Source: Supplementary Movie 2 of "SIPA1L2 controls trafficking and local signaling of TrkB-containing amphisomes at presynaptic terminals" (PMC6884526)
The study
The authors examine how the receptor TrkB and the RapGAP protein SIPA1L2 are handled in axons of cultured hippocampal neurons, and test the part played by Snapin, an adaptor previously reported to recruit the motor dynein.

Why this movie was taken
It is the Snapin-knockdown condition; a companion movie shows a scrambled-shRNA control. A rat hippocampal neuron expresses Snapin shRNA, TrkB-SNAP labelled with SiR647 (green) and full-length SIPA1L2-mCherry (magenta). Neurons were transfected at 8 days in vitro and imaged live 96 h later by confocal microscopy at 37 °C. The same axon segment appears in three stacked strips; by colour, TrkB is at the top, the merge in the middle and SIPA1L2 at the bottom. White circles were added by the authors to mark vesicles of interest. The soma side is not stated for this movie. 40 frames, displayed at 2 Hz; the real frame interval is not stated. Scale bar 5 µm.

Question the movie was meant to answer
How do the TrkB and SIPA1L2 signals behave over time along an axon with Snapin knocked down, and how do the two relate to each other?

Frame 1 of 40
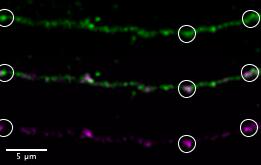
This axon carries TrkB, the BDNF receptor, which cycles between the plasma membrane and endosomes. In axons generally, ligand-activated TrkB is internalised into signalling endosomes that dynein hauls along microtubules toward the soma, while kinesins carry other TrkB carriers outward. SIPA1L2 is a RapGAP: it switches Rap GTPases off, so if it rides with TrkB it could tune the signal the receptor sends from its carrier. Snapin has been reported to couple late endosomal cargo to dynein, so depleting it tests whether these carriers lose their motor link and stall, and whether TrkB and SIPA1L2 stay together.

At the start, TrkB is spread almost continuously along the shaft with brighter puncta, probably a mix of surface receptor and closely packed vesicles. SIPA1L2 is more selective, concentrated in a few clusters over a faint, patchy background. The two overlap best in the middle circled cluster and only partly in the right-hand one; at the left edge a TrkB spot has weak, slightly offset SIPA1L2. An uncircled SIPA1L2 cluster also abuts bright TrkB. Many TrkB puncta have little SIPA1L2, so any association involves a subset. Overlap at this resolution cannot prove a shared vesicle, and one frame says nothing about motility.

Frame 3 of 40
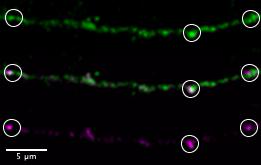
Snapin depletion has not frozen every carrier. At the left edge, a SIPA1L2 punctum comes fully into view and advances about 1 µm into the segment over both steps, with a TrkB spot shifting the same way. They now overlap more closely, as expected if the RapGAP rides with the receptor, though TrkB is not sharply resolved there. Part of the SIPA1L2 brightening is simply the punctum entering the field.

In the middle cluster both signals first slip back by about 0.3 µm, then swing 0.5 to 0.7 µm the other way, deeper into the segment, so they reverse together and gain little. That could be short motor-driven steps or jostling of a tethered vesicle; the TrkB puncta beside the shaft hold position, which argues against drift of the axon. In the right-hand cluster TrkB stays in place while the SIPA1L2 peak shifts beneath it and back. The uncircled SIPA1L2 cluster keeps its place but changes shape and dims by roughly 40%, which could be focus or loss of some RapGAP.

Without the soma side, neither dynein nor kinesin can be assigned, and knockdown may be incomplete.

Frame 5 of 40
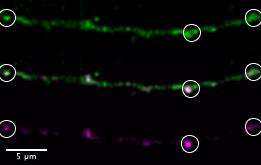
The circled carriers are being moved back and forth rather than hauled steadily along this Snapin-depleted axon. The left-edge punctum creeps inward once more, then reverses by roughly half a micrometre, and TrkB and SIPA1L2 turn back together. A shared reversal strengthens the case that receptor and RapGAP ride one carrier. Opposing motors could cause it, but so could loose tethering.

The middle SIPA1L2 cluster drifts back about 0.3 µm, undoing much of its earlier shift, so jostling around an anchor now looks likelier than a productive step. Its TrkB spreads out: one part stays with SIPA1L2 while the rest extends along the shaft, perhaps because several vesicles lie there. Its dimming and recovery may just be focus. The right-hand pair shifts slightly outward and overlaps better.

A TrkB punctum with little SIPA1L2 appears to travel about 1 µm toward the middle cluster, so some TrkB transport probably persists without obvious SIPA1L2.

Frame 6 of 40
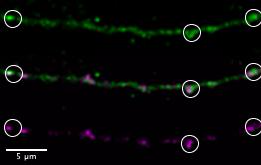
The left-edge carrier switches direction again: TrkB and SIPA1L2 move back into the segment together by about 0.3 µm, regaining roughly half of the ground lost in the last reversal. A second joint turn supports receptor and RapGAP sharing one carrier and shows that it can still move after Snapin knockdown, though in short bouts. Competing motors or a loose tether would both fit.

Just inward of it, a second SIPA1L2 punctum brightens with little TrkB, at a site that was already faintly labelled in the preceding frames, while a spot roughly 2.5 µm further along disappears. Brightening of a structure already held there, or a change of focus, is therefore likelier than one vesicle running toward the edge.

The middle cluster holds its place within about 0.2 µm, its SIPA1L2 dimmer and elongated. On the right, SIPA1L2 brightens beside TrkB rather than over it, so the better overlap seen earlier has not lasted. At the uncircled cluster TrkB dims while SIPA1L2 persists, suggesting that some SIPA1L2 is held there independently of the amount of TrkB.

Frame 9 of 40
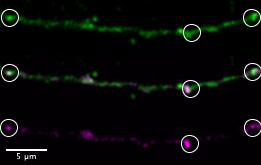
Receptor and RapGAP keep moving together at the left edge, still in short reversing bouts. TrkB and SIPA1L2 advance roughly 0.6 µm into the segment over two steps, then return about 0.5 µm in one, ending near where they began. A TrkB punctum below the shaft stays put, so this is not axon drift. Repeated joint turns support a shared carrier that can move after Snapin depletion but gains no distance, perhaps through balanced opposing motors or loose tethering.

The SIPA1L2-poor TrkB punctum that was travelling toward the middle cluster arrives at its near side and brightens. It seems to slip back about 0.4 µm and dim for one frame, then returns. Having come about 1.7 µm from its resting place at the start, it now stalls there, so some receptor transport reaches this site and stops. The cluster's own SIPA1L2 is compact and wobbles within about 0.3 µm.

The other sites argue against a fixed pairing. On the right, SIPA1L2 dims and shifts from one side of TrkB to the other, which favours neighbouring structures there. The uncircled SIPA1L2 cluster persists while TrkB recovers, consistent with local retention.

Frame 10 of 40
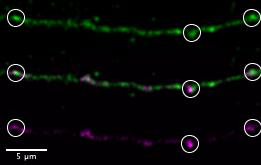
The left-edge carrier makes one of its larger single steps, moving 0.7 to 0.8 µm into the segment and more than regaining the ground lost in its last reversal. TrkB and SIPA1L2 travel together, so depleting Snapin has neither immobilised this carrier nor stripped off its RapGAP. The SIPA1L2 peak sits slightly behind TrkB and is dimmer and more spread, which could mean two closely packed vesicles or one vesicle sampled at slightly different moments. A faint SIPA1L2 punctum just ahead brightens but holds its place within 0.1 µm, and the TrkB spots beside the shaft farther along barely move, so the carrier is moving relative to its surroundings rather than with a shifting axon.

In the middle, SIPA1L2 wobbles back by about 0.35 µm, still within its usual range, while TrkB around it dims. That fits a confined SIPA1L2 structure with loosely associated receptor; the TrkB spot that stalled beside it remains. On the right, SIPA1L2 shifts inward more than TrkB does, again suggesting neighbours. The uncircled cluster holds its place.

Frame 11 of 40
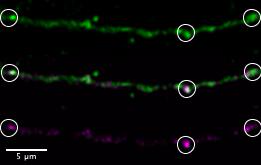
The left-edge carrier reverses yet again. TrkB and SIPA1L2 move back toward the edge together by about 0.4 µm, undoing roughly half of the last advance. SIPA1L2 still sits about 0.2 µm to the edge side of TrkB, as it did while the carrier moved the other way. An offset that does not flip with direction is not simply a delay between the two channels; it may be how the two proteins lie on one carrier, or a small residual shift. The joint turn itself again favours a shared carrier.

In the middle, SIPA1L2 shifts about 0.4 µm the same way, and bright TrkB now lies over it instead of beside it. This weakens my reading of loosely associated receptor there. The TrkB stretch on its edge-facing side fades somewhat at the same time, so receptor vesicles may have joined it, but one step cannot separate that from fluctuation. TrkB spots beside the shaft move less than 0.2 µm, too little to explain these shifts.

The uncircled SIPA1L2 cluster dims while TrkB brightens, and faint SIPA1L2 patches appear on both sides. Some RapGAP may have left this site, though focus could produce the same change. On the right, the two signals stay partly offset.

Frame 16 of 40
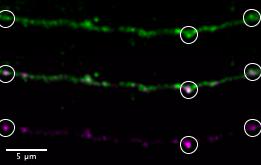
The left-edge carrier is still being moved without making headway: it backs up 0.4 to 0.5 µm, advances about 0.7 µm, retreats about 1 µm over the next two steps, then holds near the edge. SIPA1L2 follows TrkB through these turns, though TrkB smears out during the long retreat and is dim by the end. The RapGAP therefore stays on a carrier that can move but now pauses, probably because opposing motors or a tether hold it. Fading TrkB could mean receptor loss, but focus is as likely.

In the middle, SIPA1L2 stays bright and confined within about 0.4 µm while TrkB over it fades and returns, and both end up slightly farther inward. That fits a retained structure with fluctuating receptor. A nearby TrkB punctum farther inward holds position with little SIPA1L2.

At the uncircled cluster, SIPA1L2 brightens almost threefold in one step, so the dimming just before it was not lasting loss. It then declines over the following steps and ends about as dim as it began, while TrkB persists. RapGAP may be leaving gradually, or the cluster is moving through focus. On the right, the signals end better overlapped, although TrkB has dimmed.

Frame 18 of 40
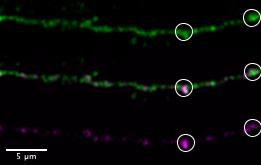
The left-edge carrier pauses for one step, then retreats to the very edge of the segment. During the pause TrkB brightens again over a compact SIPA1L2 punctum, so the receptor loss I raised last time now looks unlikely; focus explains the fading better. In the next step the carrier shifts at least 0.5 µm outward: TrkB is cut off by the field edge and only a trace of SIPA1L2 remains in view. A carrier only partly seen cannot show whether this is sustained transport or one more short excursion, nor which motor acts.

In the middle, TrkB first condenses over SIPA1L2, then both shift about 0.6 µm toward the same edge. SIPA1L2 stretches and TrkB spreads, consistent with a tethered cluster being tugged. A TrkB spot beside the shaft barely moves and the uncircled SIPA1L2 cluster stays put, arguing against drift of the whole axon, but local shaft movement is possible.

About 2 µm inward of the uncircled cluster, a SIPA1L2 punctum brightens to about twice its earlier level on the shaft and stays there for both frames, so RapGAP may be collecting at a second site while the old one remains dim. On the right, TrkB brightens while SIPA1L2 spreads and then dims, so their overlap remains unstable.

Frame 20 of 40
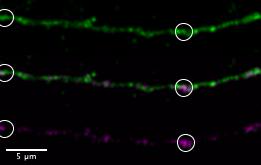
The left-edge carrier waits at the border of the segment: TrkB persists there through both steps, while SIPA1L2 disappears for one frame and then returns over it. Because the carrier is half out of the field, the gap is better explained by position or focus than by RapGAP unbinding, and nothing here shows sustained outward transport.

In the middle, receptor is redistributing around a retained SIPA1L2 structure. TrkB resolves into two peaks about 1 µm apart, and only the inward one carries SIPA1L2; TrkB then dims and smears, while SIPA1L2 broadens but shifts less than 0.2 µm. Two or more vesicles, one of them SIPA1L2-poor, probably crowd here, held by a tether or stalled motors.

On the right, the signals overlap well for one frame, then both stretch along the shaft. The TrkB peak shifts about 0.4 µm outward and the SIPA1L2 peak about 0.5 µm inward, with a fainter tail beneath TrkB. That could be one vesicle leaving another behind, or one carrier elongating.

At the uncircled cluster, SIPA1L2 brightens with TrkB, then falls to its lowest level so far, while the SIPA1L2 punctum about 2 µm inward stays bright. RapGAP may be redistributing along the shaft, though focus could contribute. A TrkB spot beside this cluster edges 0.2 to 0.3 µm along toward the bulge on the shaft.

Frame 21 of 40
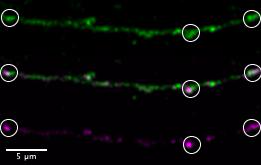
The separation seen on the right does not last, so one vesicle leaving another behind now looks less likely. TrkB moves back inward by about 0.8 µm, SIPA1L2 shifts about 0.5 µm the other way, and both form one short, overlapping stretch. That fits a single elongated carrier or a few vesicles confined together.

At the left edge, receptor and RapGAP re-enter together by 0.7 to 0.8 µm, with SIPA1L2 trailing slightly, so this carrier continues its reversals.

In the middle, SIPA1L2 condenses into a brighter, compact punctum and moves about 0.5 µm toward the right-hand pair. TrkB shifts further and now lies mostly ahead of it, while a second TrkB punctum stands out behind. The sharper SIPA1L2 may be refocusing, but the rearranged TrkB supports several crowded vesicles rather than one. The TrkB punctum just beyond barely moves along the axon, so axial drift does not explain these shifts. SIPA1L2 at the uncircled cluster partly recovers.

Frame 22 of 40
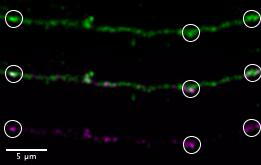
The left-edge carrier takes another step into the segment with receptor and RapGAP together, so depleting Snapin still has not immobilised it. SIPA1L2 moves about 0.7 µm and TrkB about 0.45 µm, which closes the gap seen one frame earlier, and the two now form a single compact, overlapping punctum. That SIPA1L2 catches up so quickly favours one carrier over two separating vesicles. A TrkB spot beside the shaft shifts only about 0.1 µm, arguing against axon-wide drift. This is still within the carrier's earlier back-and-forth range, so it does not show sustained transport.

In the middle, SIPA1L2 dims and moves only about 0.3 µm, enough to overlap TrkB better, while the TrkB punctum behind it fades into the shaft signal. The structure probably remains confined, with crowded receptor around it. On the right, SIPA1L2 dims and spreads under a stable TrkB stretch.

The uncircled cluster keeps both proteins, but the SIPA1L2 punctum about 2 µm farther along now outshines it, with a neighbour beside it. This strengthens the case that RapGAP is redistributed along the shaft. The TrkB spot that stood apart from the shaft now abuts the bulge at the cluster, so that receptor has joined or been drawn toward it.

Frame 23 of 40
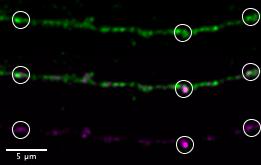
The left-edge carrier extends its inward movement to a third consecutive step, with receptor and RapGAP still together. TrkB advances about 0.5 µm and SIPA1L2 about 0.9 µm, and SIPA1L2 is now broader and slightly ahead, having trailed two frames ago. A fixed delay between the channels would not reverse their order during movement in one direction, so the broad SIPA1L2 more likely means a change of shape, focus or packing. The carrier has now gone slightly beyond its earlier range. Three steps in one direction are also expected now and then from a carrier that steps both ways, so motor-driven transport is possible but not shown.

In the middle, SIPA1L2 becomes compact and bright and swings back about 0.8 µm toward the left. Some TrkB remains beneath it, while a brighter TrkB spot sits about 1 µm to its left with little SIPA1L2, supporting crowded, unequal vesicles. The TrkB punctum on the other side moves slightly the opposite way, so axial drift cannot explain the swing. On the right, SIPA1L2 shifts to the inward end of a dimmer TrkB stretch.

At the uncircled cluster TrkB dims sharply while SIPA1L2 persists, again consistent with local RapGAP retention, though focus may contribute.

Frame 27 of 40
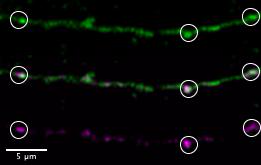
The left-edge carrier's inward movement ends here, so it was a short burst. Receptor and RapGAP go forward once more by 0.3 to 0.6 µm while TrkB dims, fall back 0.6 to 0.7 µm one step later, pause, then move inward again. SIPA1L2 finishes about where it began, with TrkB slightly ahead. The two proteins thus stay together through another reversal with little or no gain, which fits balanced opposing motors or a loose tether.

In the middle, SIPA1L2 stays bright and wobbles by 0.4 µm or less. TrkB, spread over two areas at first, condenses in the last two steps, and both end in one compact, overlapping punctum slightly farther right. Crowded vesicles have probably drawn together, although focus could sharpen TrkB too.

On the right, SIPA1L2 brightens at the inward end of TrkB, dims, then overlaps it again: their relation fluctuates without either leaving. The uncircled cluster keeps SIPA1L2 while TrkB recovers, so last time's dimming was not lasting loss. Snapin-depleted carriers still move, but this interval shows confinement rather than net transport.

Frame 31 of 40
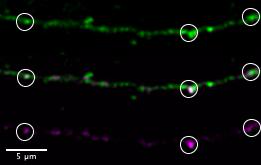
The left-edge carrier still works in short bouts after Snapin depletion, and this time it gains ground. Receptor and RapGAP slip back together by about 0.2 to 0.5 µm over two steps, then advance about 1 µm in the next two, ending 0.6 to 0.7 µm farther into the segment. Another joint turn fits one shared carrier; opposing motors or a loose tether could drive it. SIPA1L2 dims in the last step but stays over TrkB, so focus is as likely as RapGAP loss.

In the middle, SIPA1L2 swings back slightly, then creeps about 0.6 µm toward the right-hand pair. TrkB dims, then brightens as two unequal parts, with SIPA1L2 mainly on one, so the merging I suggested last time did not last. A neighbouring TrkB punctum with little SIPA1L2, long stationary, ends about 0.6 µm closer, most of it gained in the last two steps. It moves the opposite way to SIPA1L2, which rules out simple axial drift.

On the right, overlap remains partial. At the uncircled cluster, SIPA1L2 dims and ends at the shaft while most TrkB lies in the side bulge, consistent with separate local pools.

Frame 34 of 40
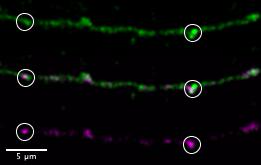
A receptor carrier with little SIPA1L2 now makes the clearest directed run so far, showing that Snapin depletion leaves at least some TrkB transport working. The bright TrkB punctum between the middle and right-hand clusters covers about 0.5, 1 and 0.5 µm in successive steps, without reversing, until it reaches the middle cluster. Such persistence is probably motor-driven, although without the soma side the motor stays unknown. This punctum had mostly held its place before, so it was a paused carrier rather than a fixed landmark.

SIPA1L2 in the middle stays within about 0.3 µm while its own TrkB dims; the arriving receptor then lies beside it and partly overlaps. This supports SIPA1L2-rich and SIPA1L2-poor vesicles crowding at one site, though docking or fusion cannot be told apart from proximity.

The left-edge carrier only wobbles by 0.3 to 0.4 µm, so its last advance did not continue. On the right, SIPA1L2 stretches along the shaft while still overlapping TrkB, and the uncircled cluster holds its place.

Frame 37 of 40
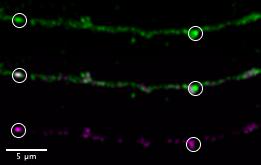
The receptor carrier that ran to the middle cluster has stopped there. Its TrkB condenses into one compact punctum and shifts by no more than about 0.3 µm over three steps, so the site seems to capture or stall cargo in this Snapin-depleted axon. SIPA1L2 stays roughly 0.3 to 0.5 µm to one side and dims in the last step without spreading over TrkB. That favours a neighbouring vesicle over fusion, though the dimming may be focus.

The left-edge carrier loses its recent gain. Receptor and RapGAP retreat toward the edge, rebound slightly, then retreat again, ending about 0.8 to 1 µm back. They overlap tightly after each retreat and are offset at the rebound, as a shared carrier pulled by opposing motors could produce. The TrkB spot beside the shaft barely moves, arguing against drift.

At the uncircled cluster, SIPA1L2 now reaches into the side bulge beside patchier TrkB, which weakens my suggestion of separate pools. On the right, overlap still fluctuates in place.

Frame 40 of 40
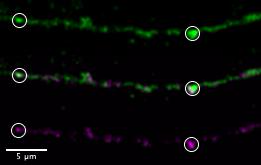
Carriers in this Snapin-depleted axon end the movie held in place, with receptor and RapGAP still together. The left-edge carrier, which had kept reversing, now stays within about 0.3 µm: TrkB wobbles and SIPA1L2 hardly moves. SIPA1L2 dims in the first step and stays weak over TrkB. Partial RapGAP loss is possible, but focus is as likely.

In the middle, SIPA1L2 sharpens beside TrkB, nearly vanishes for one frame as TrkB also dims and spreads, then returns at almost the same place; such rapid recovery suggests focus, not unbinding. TrkB ends brighter and broader, its peak about 0.3 µm from SIPA1L2 instead of 0.45 µm, and covers much of it while one side stays SIPA1L2-poor. My preference for neighbours over fusion is therefore weaker: tight crowding, docking or fusion all fit.

The right-hand and uncircled clusters fluctuate in place, with SIPA1L2 on the right fading toward the inward end of its TrkB stretch. Across the movie, TrkB can still run and some SIPA1L2 moves with it, but the followed SIPA1L2-positive carriers show mostly confined or reversing motion. Attributing that to Snapin loss requires comparison with scrambled-control axons.

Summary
In axons, motors move TrkB along microtubules in endosomes and other carriers. SIPA1L2, a RapGAP, could tune receptor signalling if it travels on them. In this Snapin-depleted axon, TrkB lines most of the shaft and SIPA1L2 marks a subset of sites. Times are frame numbers because the real interval is unknown. The left-edge carrier moves both proteins together, nearly step for step, wandering about 2 µm in (frames 1–10), back to the edge (18–20), to 3.3 µm (20–33), then back to about 2.2 µm. Its longest inward run (20–24) is little more than such two-way stepping would give by chance, so it is mobile but without a clear direction. The middle SIPA1L2 cluster stays within about 1.2 µm, with no net spread over time. Two SIPA1L2-poor TrkB puncta run into that cluster from opposite sides, about 1.7 µm (3–7) and 2.5 µm (29–34), and stop. The right-hand pair fluctuates in place. Opposing motors, tethering or crowding could each explain the confinement.

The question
Largely answered for behaviour, partly for cause. Circled SIPA1L2-positive structures oscillate or stay confined. Joint turns at the left edge (frames 5, 6, 9–13, 25 and 28–31) are the best evidence for a shared carrier that survives Snapin knockdown. Elsewhere the relation is looser: frames 9 and 20 show partial overlap in the middle, frame 27 close overlap, and frame 40 again an SIPA1L2-poor side. In the companion scrambled-shRNA axon, by contrast, two carriers bearing both proteins travel about 20 and 14 µm toward the soma, with pauses but no sustained reversal; no SIPA1L2-positive carrier here nets more than about 2 µm. That fits Snapin helping to drive soma-directed transport. In other work Snapin links dynein to late endosomes and amphisomes, and its loss roughly halves the dynein on them (PMC5235353), so residual movement is expected. One axon per condition, unstated intervals, unknown knockdown level and unknown soma side here mean that cause and motor stay unproven.

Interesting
1. The middle site holds SIPA1L2 and stops TrkB carriers arriving from both sides (frames 7 and 34). It could be a docking site, such as a presynaptic bouton or a microtubule gap. Confidence is moderate for stopping, low for cause. Imaging with synaptophysin and microtubule markers, and counting stops there versus elsewhere, would test this.

2. The uncircled SIPA1L2 cluster dims by about a third on average between frames 1–10 and 16–30, with its minimum at frame 20, then largely recovers. A SIPA1L2 punctum about 2 µm farther along roughly doubles from frame 17 and outshines the cluster at frame 22. SIPA1L2 may redistribute from a local store; total SIPA1L2 falls less than 10%, so bleaching is unlikely, but focus could contribute. Confidence is low to moderate; photoactivating SIPA1L2 at the cluster would test it.

3. TrkB beside that cluster starts as a separate spot, moves toward the shaft around frames 18–22 and then belongs to a side bulge that lasts to the end. This could be receptor in a retracting filopodium or nascent branch. Confidence is low; a membrane marker, LifeAct and longer imaging would show whether a protrusion is there.

